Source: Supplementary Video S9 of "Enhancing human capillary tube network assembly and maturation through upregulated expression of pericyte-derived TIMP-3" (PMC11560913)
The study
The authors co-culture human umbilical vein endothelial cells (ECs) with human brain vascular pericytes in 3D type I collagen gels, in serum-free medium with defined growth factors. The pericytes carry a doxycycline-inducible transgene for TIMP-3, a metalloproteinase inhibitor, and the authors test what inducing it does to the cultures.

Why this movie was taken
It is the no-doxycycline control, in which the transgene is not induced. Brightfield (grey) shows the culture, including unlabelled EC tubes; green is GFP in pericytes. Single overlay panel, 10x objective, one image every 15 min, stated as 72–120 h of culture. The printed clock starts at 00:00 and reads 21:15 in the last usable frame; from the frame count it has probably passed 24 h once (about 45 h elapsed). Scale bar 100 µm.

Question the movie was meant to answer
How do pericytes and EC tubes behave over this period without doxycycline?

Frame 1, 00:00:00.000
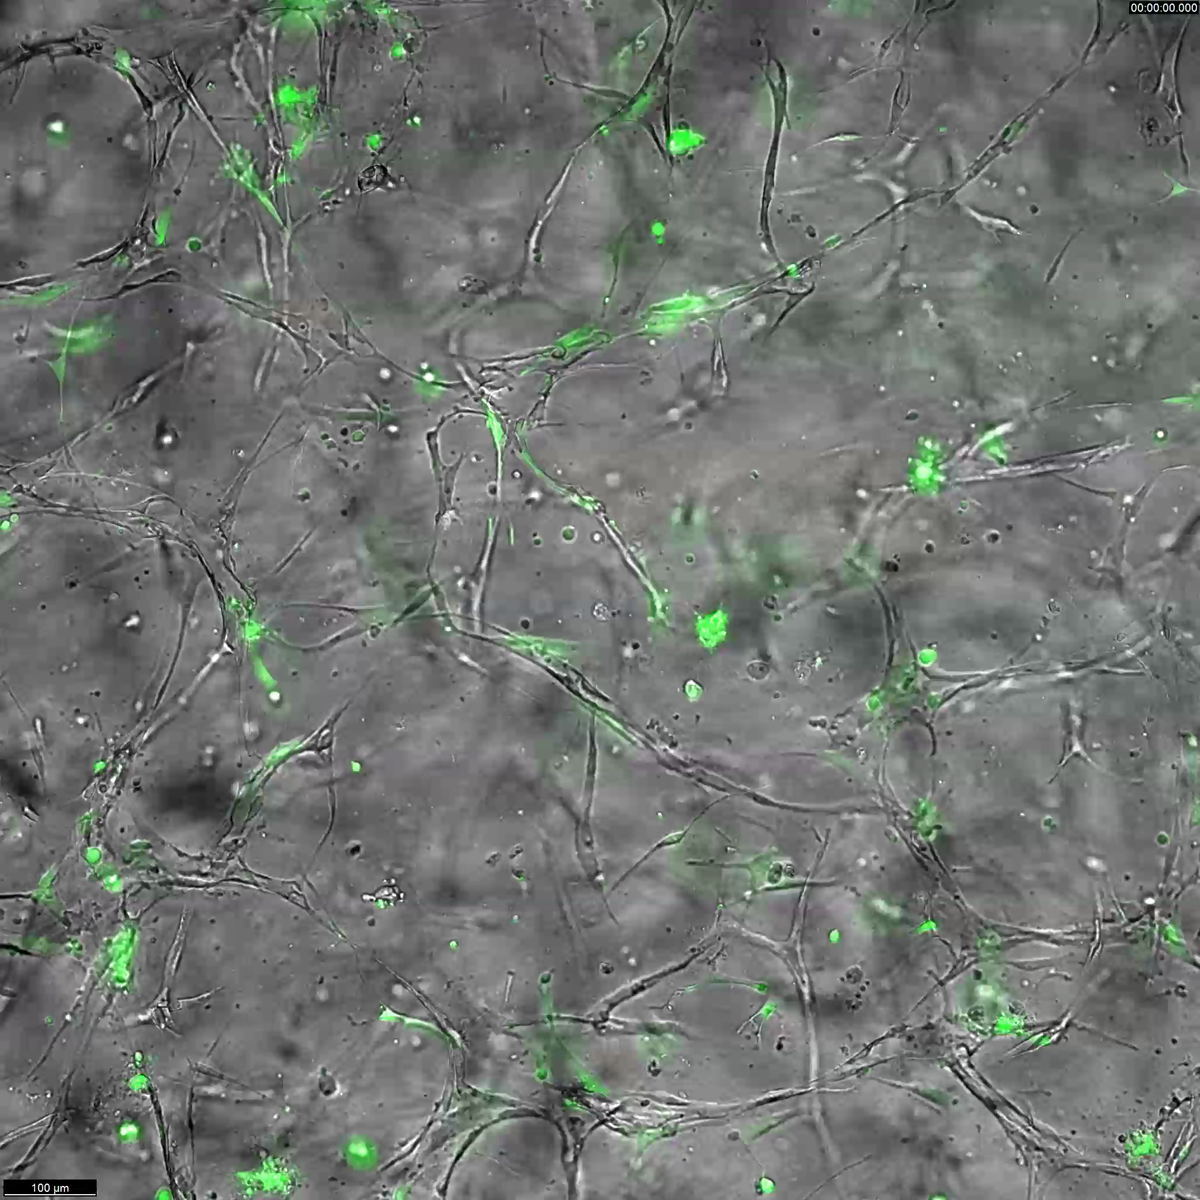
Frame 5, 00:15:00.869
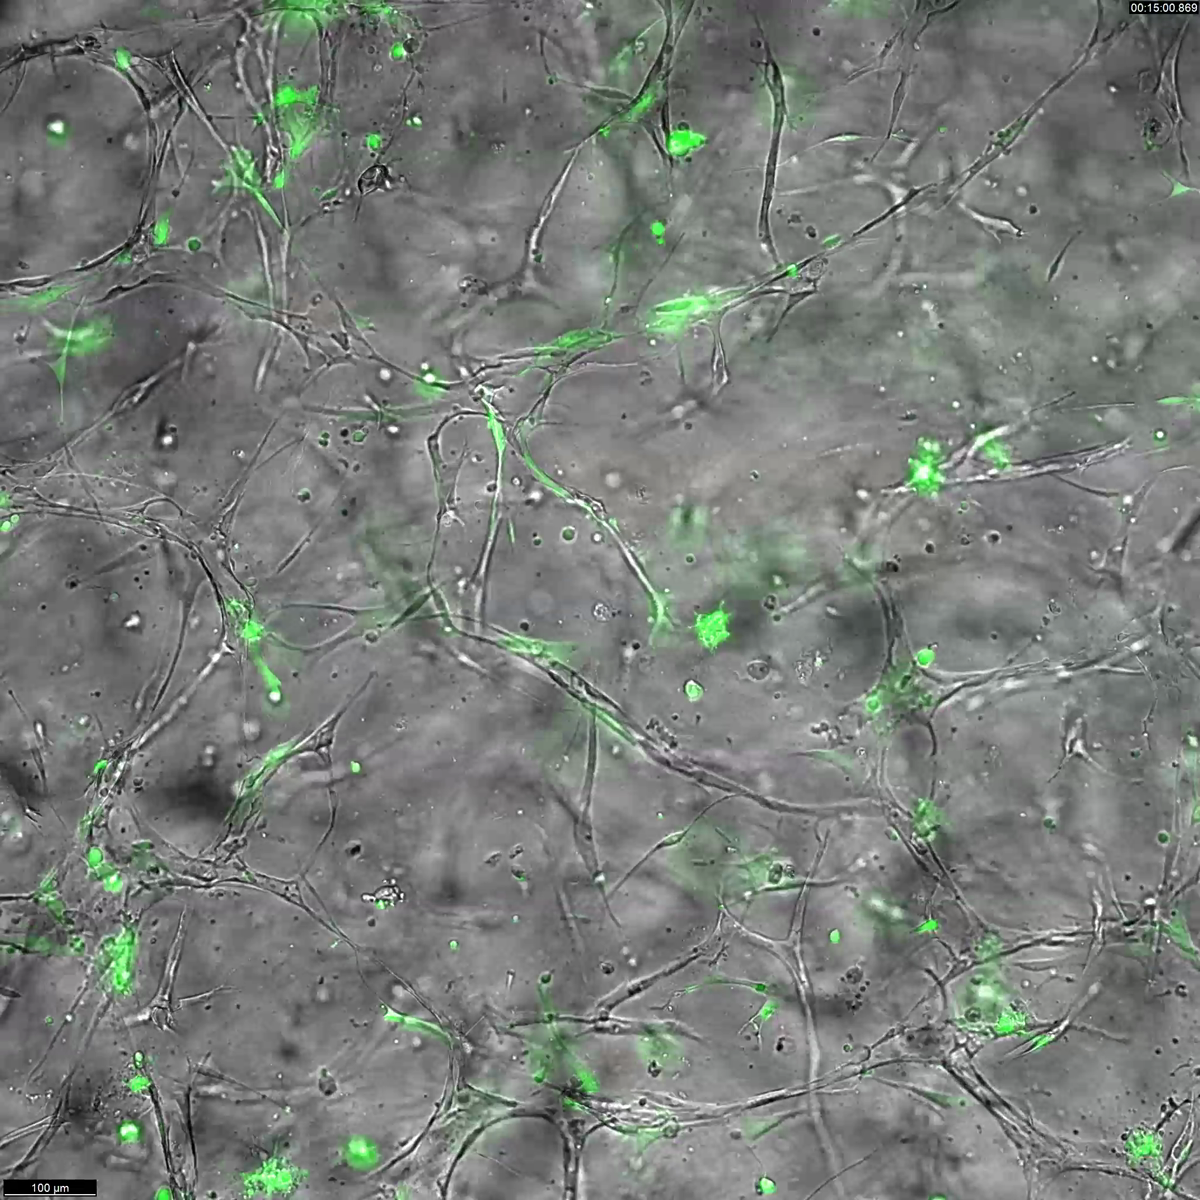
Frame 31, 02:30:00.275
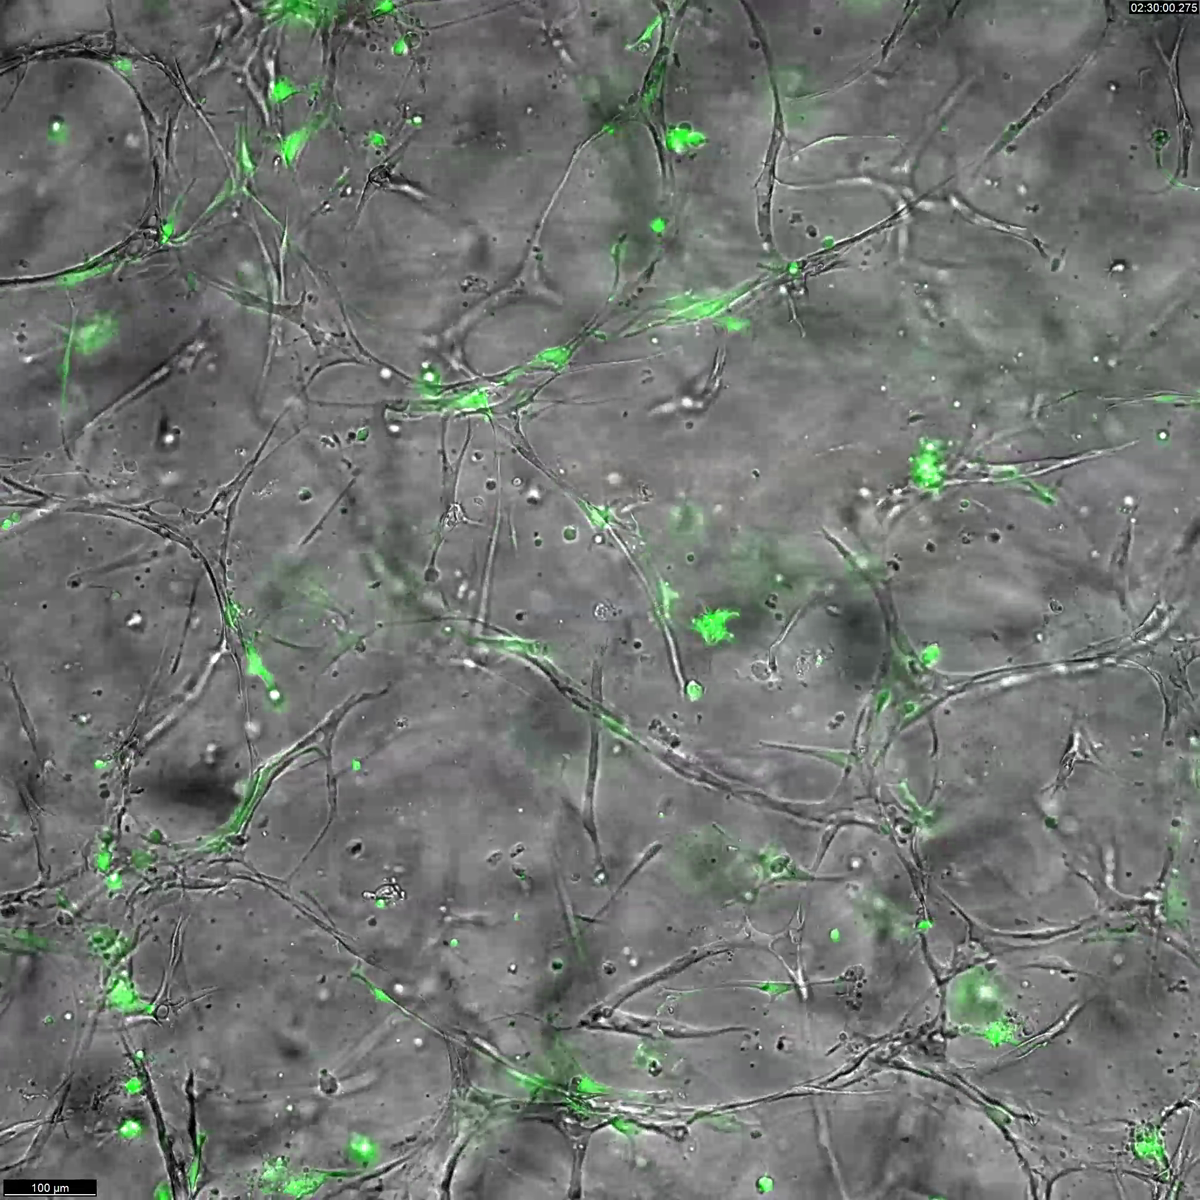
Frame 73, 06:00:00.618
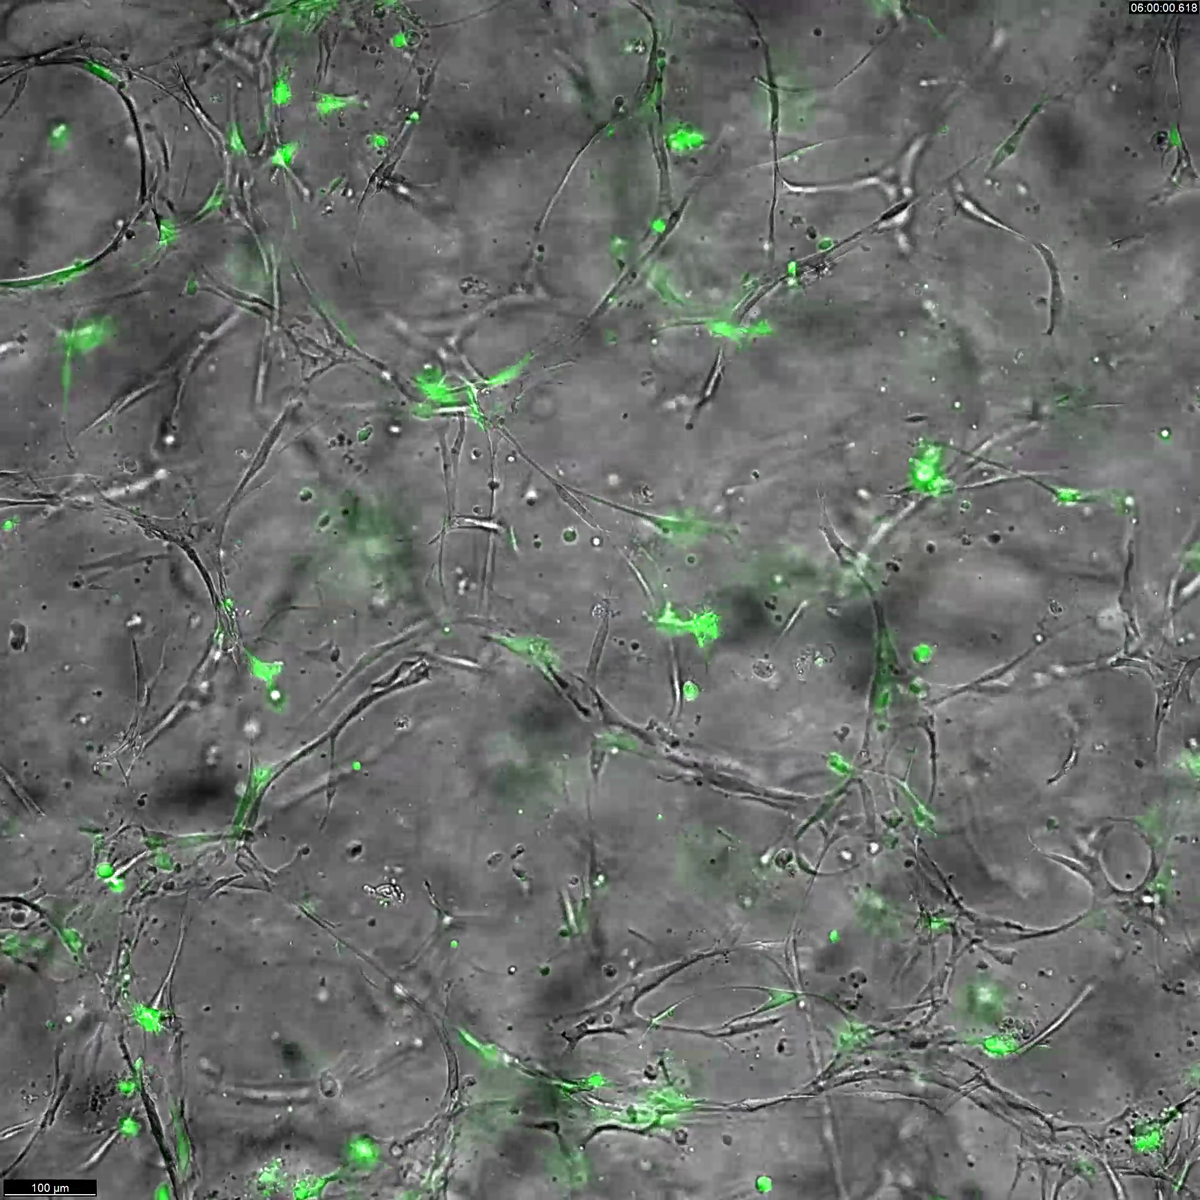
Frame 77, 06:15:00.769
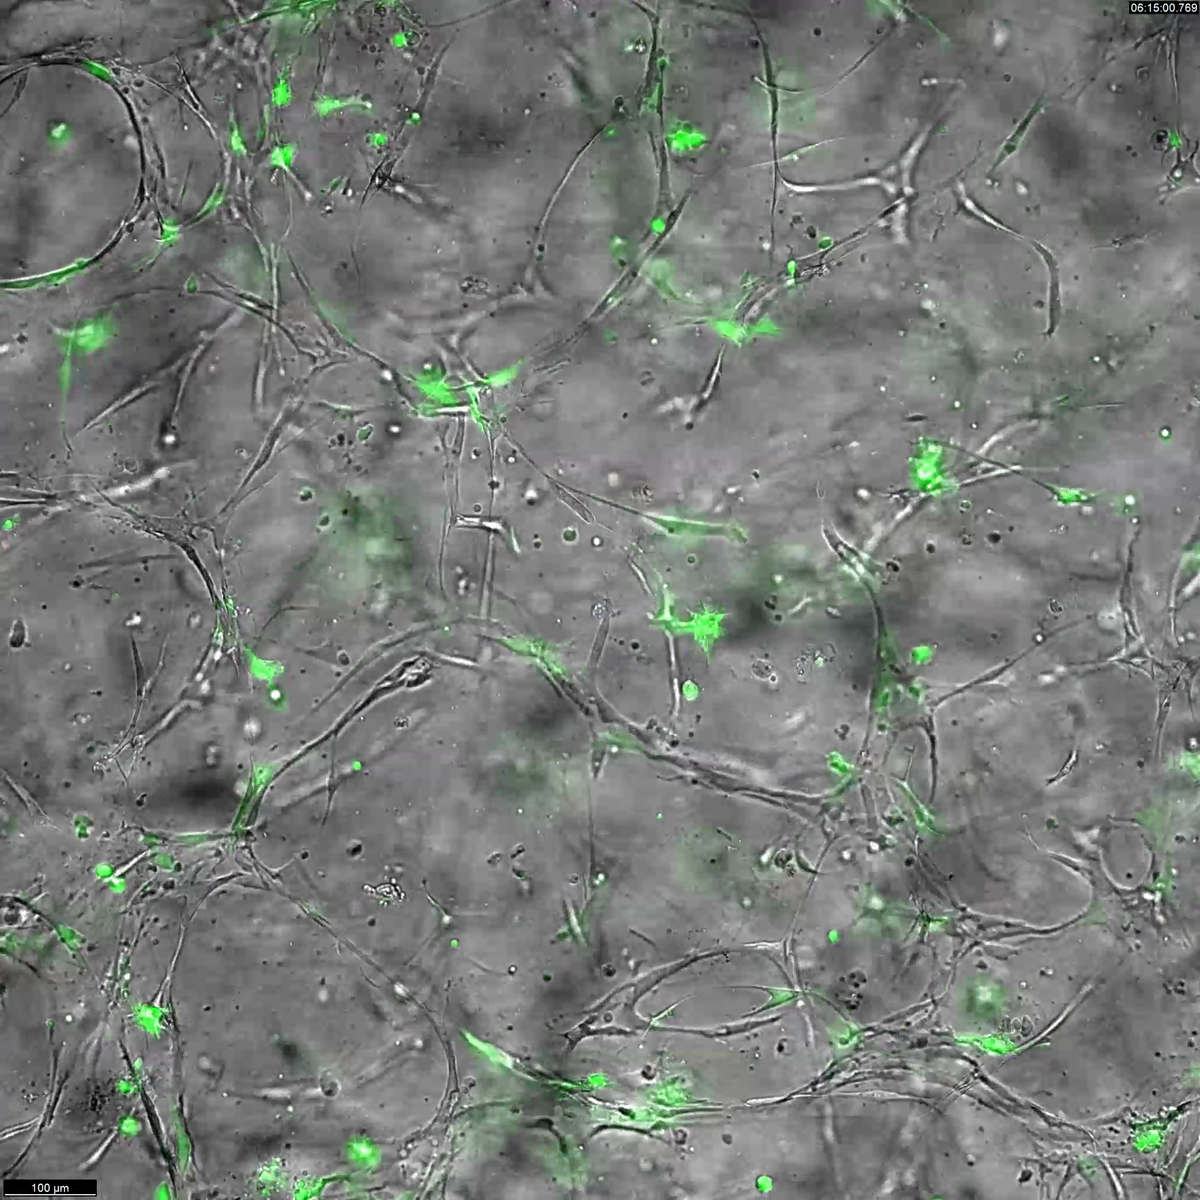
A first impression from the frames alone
A persistent EC ring keeps shrinking while fixed bodies elsewhere in the gel stay put. Seen: a smooth arc at the upper left is present at the start and remains a rounded ring at the end, with its height falling from roughly 240 to 160 µm (notes; consistent with the sheets). Over the same 45 h, granular bodies and round cells in the central and right close-up keep nearly the same positions. This argues against uniform contraction of the whole gel. Inference: the ring may shorten by actomyosin tension or cell rearrangement, sliding through or locally compacting the matrix, like a purse string. A purse-string loop in a 3D capillary network would be a form of remodelling distinct from sprouting or pruning. Tilt or a depth change of the ring could exaggerate the shrinkage, and bodies far from the ring cannot rule out local collagen compaction.

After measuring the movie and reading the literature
Vessel-cell loops close around undisturbed gel islands
A smooth loop of blood-vessel cells closed in from about 257 to 165 µm high over 45 hours while specks in the gel inside it hardly moved, so the loop travels through or eats into the gel rather than squeezing it, most likely as part of the tube widening already known in these cultures.

What is missing comes first: no z-stack, collagen signal, protease inhibition or myosin inhibition exists for these movies, so the cause of closure is untested, and one supporting test failed to repeat.

The observation itself holds. At the upper left of this no-doxycycline co-culture a smooth endothelial arc closes steadily for 45 h. Traced in all 182 time points, its height falls from 257 to 165 µm and its fitted radius from 127 to 81 µm, about 1 µm/h. The field does not drift, persistent bodies show no gel-wide contraction, and the edge stays equally sharp. The ring is cropped by the frame, so its whole perimeter was not measured.

The first reader could not exclude local compaction because the reference bodies were far away. Bodies inside the ring settle most of that. All 13 checked tracks that began 12-50 px from the rim moved 3 px or less in 10 h, and 26 of 29 interior tracks did so overall, though these come from only about a dozen bodies. An earlier, looser tracker showed a few inward moves; the checked run kept these only within 10 px of the rim. So the rim moves through or removes gel without pushing what lies ahead.

The likeliest reading is that the ring is the rim of a collagen island and the tube space around it is widening. The authors' fixed cultures show exactly this geometry, broad tubes around smooth, pale, round islands. Just outside the first ring, spots and texture change faster than elsewhere, as open space would; but at the second ring this difference was absent (24% persistent inside, 37% outside), so it cannot be offered as general proof. A tension-driven cord sliding through the gel remains a serious rival.

Closure is not special to this ring: a second ring in the same movie shrinks, and in 2 of 5 other movies opened, both endothelial-only, a small ring disappears and an arc tightens. Pericytes are therefore unnecessary. The TIMP-3-induced field showed no closing smooth ring, but one mesh in one field tests nothing.

The paper reports progressive widening and endpoint widths, not islands over time. The same group's review describes protease-cut tunnels, and chick and zebrafish work describes vanishing islands and no-flow mesh shrinkage. This is a new case of a known kind. Labelled collagen in z-stacks, with separate MMP and myosin inhibition, would decide the mechanism.

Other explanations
1. Purse-string tension, with the cord sliding or cutting through gel without compacting it: 27%. For: smooth round concave rim, steady closure, undisturbed interior. Against: tension never measured; radius and radius squared fit time equally well. It may coexist with erosion.
2. Local gel compaction: 6%. For: a few loose tracks near the edge moved inward, and the last 10 px is untested. Against: 13 of 13 checked tracks 12-50 px inside stayed within 3 px.
3. Tilt or depth change of a constant ring: 6%. For: one focal plane, ring cut by frame. Against: constant edge contrast and falling arc length; other rings shrink too.
4. Drift or whole-gel contraction: about 1%, excluded by checks.

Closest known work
Nearest: PMC9441561 (opened, passages), same laboratory's review: EC-only tubes widen and shorten over time; MT1-MMP cuts matrix-free tunnels within which tubes remodel. Same system; what is left as new is the time course of single islands and the undisplaced interior.
PMC8669669 (opened, passages): coalescent angiogenesis in chick membrane; tissue islands vanish as capillaries merge. Same geometry; perfused and in vivo.
PMC10706262 (opened, passages): zebrafish plexus; without flow all measured meshes shrank. Same no-flow shrinkage; different tissue.
PMC11767722 (opened, passages): HUVEC networks in fibrin-collagen; lumens enlarge, then prune under flow; no single islands in passages read.
PMC7005619 (abstract only): endothelial MT1-MMP in intussusceptive angiogenesis.

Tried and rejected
Inside/outside mobility as general proof of open space: failed at the second ring, and the first-ring inside sample is mainly one body. Closure law: undetermined. Tracing of Video3's large ring and of the small ring at frame 200 missed the rim; watershed areas wandered; not used. Ten-hour texture correlation low nearly everywhere. Loose tracker replaced by forward-backward tracks. TIMP-3 prevention of closure: dropped from the claim, one mesh only. Lacuna literature search returned mainly bone papers.

